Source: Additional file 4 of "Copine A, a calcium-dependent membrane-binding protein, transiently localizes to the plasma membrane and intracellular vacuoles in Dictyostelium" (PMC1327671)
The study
Copines are a family of soluble proteins with two C2 domains, a motif that binds phospholipids when calcium is present. The authors identify copine genes in the amoeba Dictyostelium discoideum and study one product, copine A (CpnA): its expression in development, its membrane binding, and where a GFP-tagged version sits in cells.

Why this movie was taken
Starved Dictyostelium cells are known to respond to cAMP with brief rises in cytosolic calcium, so the authors imaged live starved cells. These are wildtype (NC4A2) cells overexpressing GFP-CpnA, starved for 10 h in buffer on a glass-bottom dish; several neighbouring cells are in view. The single grey channel is GFP-CpnA fluorescence (brighter means more of the tagged protein); expression level varies between cells. Laser scanning confocal, 60x water-dipping objective, one image every 2.5 s, 29 frames (about 70 s if none are omitted), played at 2 images per second. No clock or scale bar.

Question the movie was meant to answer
Where is GFP-CpnA within each starved cell, does its distribution change over time, and how do neighbouring cells compare?

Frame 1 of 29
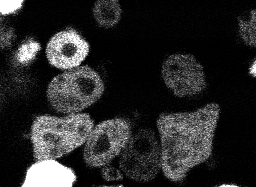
These are starved Dictyostelium amoebae whose copine A can probably move between the cytosol and membranes. Each copine carries two C2 domains; in C2 proteins generally, bound calcium helps these domains dock onto acidic phospholipids, so a rise in cytosolic calcium can pull a soluble protein onto a membrane within seconds. After hours of starvation, Dictyostelium cells signal to one another with cAMP, which is known to trigger brief calcium rises. The movie asks whether GFP-CpnA relocates spontaneously in such cells, and whether neighbours do so together.

At the start, most of the GFP-CpnA in the readable cells is soluble: it fills the cytoplasm almost evenly, with no continuous bright rim at the plasma membrane, even where neighbours touch. That fits resting calcium, though calcium itself is not measured. Rounded compartments exclude the protein, such as the large dark body in several cells; these could be nuclei or vacuoles, including contractile vacuoles. One angular cell has a faint ring inside a dark spot, possibly a little copine on an organelle membrane, but it is close to the noise.

Brightness differs widely between neighbours because expression differs, and the saturated cells hide their internal distribution. Changes must therefore be judged within each cell, membrane against its own cytoplasm.

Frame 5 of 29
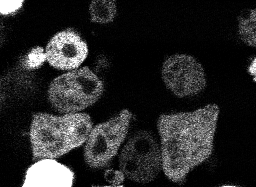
One cell has just sent part of its copine A to the plasma membrane and taken it back. In the oval cell below the bright round one, GFP-CpnA is cytosolic through frame 3, lines much of the cell edge in frame 4 as the cytoplasm dims, and is cytosolic again by frame 5. Binding and release therefore fit within about 5 s. The simultaneous cytoplasmic loss points to redistribution of existing protein, and the rim also follows membrane free of neighbours, so cell overlap cannot explain it.

The blocky cell touching it may respond at the same moment, but internally: GFP-CpnA brightens by about 30% in a patch beside its small dark vacuole in frame 4, with no rim, and shrinks to a spot by frame 5. Internal membranes probably took up copine there.

Probably brief calcium rises made the C2 domains bind membrane lipids, and their decay released them; calcium is not imaged here. The other readable neighbours show neither rim nor patch, so the trigger is not shared by all, though this touching pair may have been activated together.

Nearby, the cell with the elongated dark body pushes out a tapered protrusion filled with cytosolic copine, so protruding evidently does not require visible membrane recruitment.

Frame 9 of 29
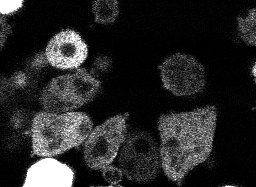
The same oval cell keeps moving copine A on and off its plasma membrane, so frame 4 was not a one-off. GFP-CpnA lines the upper and right-hand edge in frame 6 as the cytoplasm dims, largely returns to the cytosol in frame 7, marks the right-hand edges more weakly in frame 8, and is mostly cytosolic again in frame 9. Three pulses about 5 s apart suggest repeated calcium spikes acting on the C2 domains, but with one image every 2.5 s the true rhythm could be faster.

Recruitment is now uneven: the rim is clearest on the side away from the edge that spreads outward by frame 9, perhaps reflecting local calcium or lipid differences. The cell's overall dimming by then probably includes a shift in focus.

A second cell joins in frame 9. In the isolated round cell, which touches no other, copine gathers in a patch on one side of the edge, while the rest of the edge stays unmarked. This looks like local recruitment rather than a whole-cell response. The cell with the elongated dark body also shows a short bright stretch on its lower flank in that frame, less certain. The blocky and angular cells remain without a rim, so the responses are not synchronous across the group. The bright lobe beside the round cell fades without forming a rim, more likely leaving the optical section than losing copine.

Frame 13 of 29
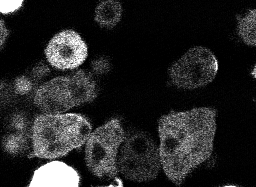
Copine A recruitment spreads through the group: the isolated, angular and blocky cells respond one after another. In the isolated round cell, the one-sided patch of frame 9 gives way in frame 10 to a rim around the whole edge with a brightened interior patch, then to a crescent on the opposite side that persists from frame 11 through frame 13. The cell bulges toward the crescent, its centre moving about a sixth of its diameter between frames 10 and 11, and a small projection trails near the site of the first patch. The crescent may therefore mark the front and the first patch the future rear. A whole-cell calcium rise could explain the rim; a crescent lasting at least 5 s suggests local calcium or a patch of favourable lipid. The bulge is smooth and fast enough to be a bleb rather than an actin-driven pseudopod, which this marker cannot tell apart.

The large angular cell responds in frame 11, with a rim and a bright internal patch, probably organelle membranes, and is cytosolic again by frame 12. The blocky cell beneath the oval one gains a partial rim beside its dark vacuole in frame 13.

Staggered timing still argues against one synchronous trigger, though a shared cAMP stimulus with variable delays remains possible.

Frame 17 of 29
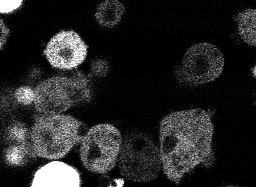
Copine A recruitment reaches a further cell before membrane-bound protein returns to the cytosol, leaving every readable cell without a clear rim by frame 17. In the blocky cell, GFP-CpnA spreads from a partial rim to most of the plasma membrane in frame 14 as the interior dims, thins in frame 15 and is essentially gone by frame 16. This binding lasts longer than the oval cell's pulses, perhaps because calcium stays raised longer.

The angular cell responds a second time in frame 14, about 7.5 s after its first, again with a rim and bright internal patch. It has no rim one frame later, though a weaker internal patch shows again in frame 16. Repeated recruitment is therefore not peculiar to the oval cell, and a recurring internal patch favours particular organelle membranes as targets.

The dim cell touching the angular one responds in frame 15 alone, with a thin rim round its visible edge, a darkened peripheral cytoplasm and a brighter centre. Low expression therefore does not prevent the response. Its timing, one frame after its neighbour, could mean a signal passing between them or coincidence.

The isolated cell's crescent weakens in frame 14 and is nearly gone by frame 15, yet the cell still advances toward that side. The crescent probably did mark its front, but continued advance does not need visible enrichment. The neighbour with the tapered protrusion rounds up without forming a rim.

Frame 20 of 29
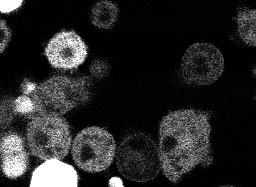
Copine A stays mostly cytosolic in the larger cells, while the dim cell beside the angular one responds again. In frame 20 its GFP-CpnA forms a thin rim with darker cytoplasm beneath and a brighter centre, the same pattern as in frame 15, about 12.5 s earlier. The interior darkens as the edge brightens, so existing protein is probably moving to membrane, and this cell joins the oval and angular cells as a repeat responder.

The oval, blocky and angular cells show no clear rim from frame 17 to 20; the angular cell keeps only a slightly brighter centre beside its dark body. For the oval and angular cells, which had pulsed about every 5 to 7.5 s, this suggests irregular calcium spikes rather than a steady oscillator, though brief events between images could be missed.

The cells keep remodelling without visible membrane copine. The blocky cell withdraws its pointed contact with its neighbour by frame 18 and rounds up, as does that neighbour, and the isolated cell draws in its faint rear. Actomyosin contraction probably drives this. At the left, two bright lobes grow and join, more likely one high-expressing cell moving into the optical section than fusion or recruitment.

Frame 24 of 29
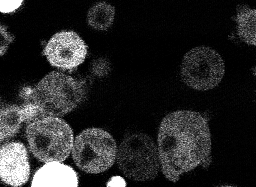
Copine A returns to the plasma membrane in two cells that do not touch. In the blocky cell, now rounded, GFP-CpnA is cytosolic through frame 22, then a thin rim appears in frame 23 and persists in frame 24, clearest along the upper and right-hand edge. The rim includes membrane facing open space, so overlap with neighbours cannot explain all of it. Much of the protein stays in the cytoplasm, unlike the strong response in frame 14, so this is probably a smaller calcium rise or the start of a larger one. A sharper focus on the cell edge could contribute.

The isolated cell forms a thin rim around its whole edge in frame 23 and is cytosolic again by frame 24. This second response is weaker than its first and shows no crescent, and the cell, now round, has stopped advancing. The shared onset could be coincidence or a diffusible signal such as cAMP; nothing here separates these.

The dim cell is cytosolic again by frame 21, so its second pulse was as brief as its first. The oval cell and the blocky cell's right-hand neighbour stay cytosolic, so renewed recruitment is limited to some cells. The angular cell smooths its upper corner without clear membrane copine.

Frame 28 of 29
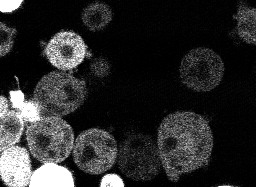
Copine A now moves to the plasma membrane in another cell, the one at the left edge of the field touching the blocky cell. Its GFP-CpnA begins to mark the side facing the gap between cells in frame 26, outlines the whole visible edge in frame 27 as the interior dims, and still marks the right-hand side in frame 28. The rim includes membrane facing the gap, so overlap cannot explain all of it. A calcium rise in this cell probably drives the C2 domains onto membrane lipids.

The blocky cell's thin rim weakens in frame 25 and is gone by frame 26 without building to the strength of frame 14, favouring a small calcium rise over the start of a large one. A faint rim is back in frame 28, just after the touching left-edge cell responds; it is weak, and whether the two are linked is unknown. The oval and angular cells stay cytosolic, so contact alone does not spread the response to all neighbours.

A high-expressing cell beside them brightens and shows a lengthening thin process, perhaps a filopodium or retraction fibre. It is probably moving into the optical section, and saturation hides any recruitment.

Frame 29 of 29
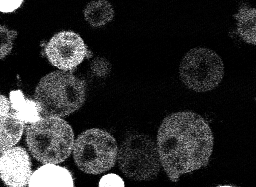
Copine A is returning to the cytosol in the left-edge cell. Its rim is thinner and now clearest along the side facing the gap, while the interior brightens again, perhaps partly from the bright neighbour. Some protein is still on the membrane about 7.5 s after the edge first brightened, so release is incomplete when the movie ends. The calcium rise that probably drove binding may be decaying, and the C2 domains letting go.

The blocky cell keeps a faint rim that does not strengthen, while the oval, angular and isolated cells stay cytosolic, so this last response is shared by at most a touching pair.

The high-expressing cell's two lobes broaden into one body, supporting a single cell entering the optical section. Its thin process fades to a remnant, having retracted or left the focal plane.

Over the movie, copine A binds membranes reversibly within seconds, often repeatedly, and neighbours mostly respond at different times, with a few coincidences. Calcium remains the likely trigger, but neither calcium nor cAMP was measured here.

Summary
Copine A cycles between the cytosol and membranes in these starved amoebae. Its C2 domains probably dock onto acidic lipids when calcium rises and let go as it falls, though neither calcium nor cAMP was measured. At the start, GFP-CpnA fills the cytoplasm without a continuous rim. The oval cell recruits it to the plasma membrane at about 7.5 s, again at 12.5 s and more weakly at 17.5 s; the touching blocky cell brightens an internal patch at 7.5 s. The isolated cell gathers a one-sided patch at 20 s, a whole-cell rim at 22.5 s, then a crescent on the opposite side that is nearly gone by 35 s. The angular cell pulses at 25 and 32.5 s, also brightening an internal patch. The blocky cell's rim begins at 30 s, peaks at 32.5 s and is gone by about 37.5 s. The dim cell pulses at 35 and 47.5 s, while the larger cells are quiet. At 55 s the blocky and isolated cells both regain weak rims. A left-edge cell responds from 62.5 s, peaks at 65 s and is still releasing protein at 70 s. Most cells end rounder, with copine mainly cytosolic.

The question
The movie answers this clearly for location and change, and partly for comparison between neighbours. GFP-CpnA is mainly cytosolic (frames 1, 17) and moves transiently to the plasma membrane (frames 4, 6, 10, 14, 15, 20, 27), often also to internal structures (frames 10, 11, 14, 15, 20). Cytoplasmic dimming accompanying several rims supports redistribution of existing protein. Binding ranges from under 5 s to about 10 s or slightly more, and most responding cells repeat it. Neighbours mostly respond at different times, but not always: angular and blocky cells overlap in frame 14, blocky and isolated cells in frame 23. The bright round cell never forms a rim. Saturated cells cannot be read, and the 2.5 s interval could miss brief events. The cause is not tested. In later work, added cAMP put CpnA on the membrane after about 7–9 s for 15 s on average, and often gave no visible response (PMC6048903). The single-image pulses here are shorter than that average, so they need not be the same cAMP response.

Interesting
1. Copine A marks opposite sides of the isolated cell in turn: a patch where a small projection later trails (frame 9), then a crescent where the cell bulges forward (frames 11–14). Local calcium, a lipid patch or a bleb-like bulge could explain the crescent. PIP3 alone is less likely, because CpnA binds PS and PI(4)P more strongly in vitro (PMC6048903). Confidence in the sequence is good, in its meaning low: it is one cell, and it keeps advancing after the crescent fades. Co-imaging a calcium sensor, PIP3 and actin reporters and a volume marker would test this.

2. The angular and dim cells brighten an internal patch in both of their pulses, so particular organelles may recruit copine along with the plasma membrane. A cell in the authors' companion aggregate movie shows a similar rim with a central cluster, and the cluster outlasts the rim. I am fairly confident of the recurrence, less so of its identity; in fixed cells CpnA is found on endosomes, lysosomes, phagosomes and contractile vacuoles (PMC7262877). Organelle markers and fast z-stacks would distinguish these.

3. The blocky cell, its right-hand neighbour and the isolated cell become rounder, and the angular cell smooths its corners. This could be cAMP-induced contraction, light stress or weaker adhesion. The rounding is clear, its cause unknown; the neighbour rounds without a visible whole-cell rim, so such recruitment is evidently not required. Lower light, added cAMP and copine-null cells would separate these possibilities.

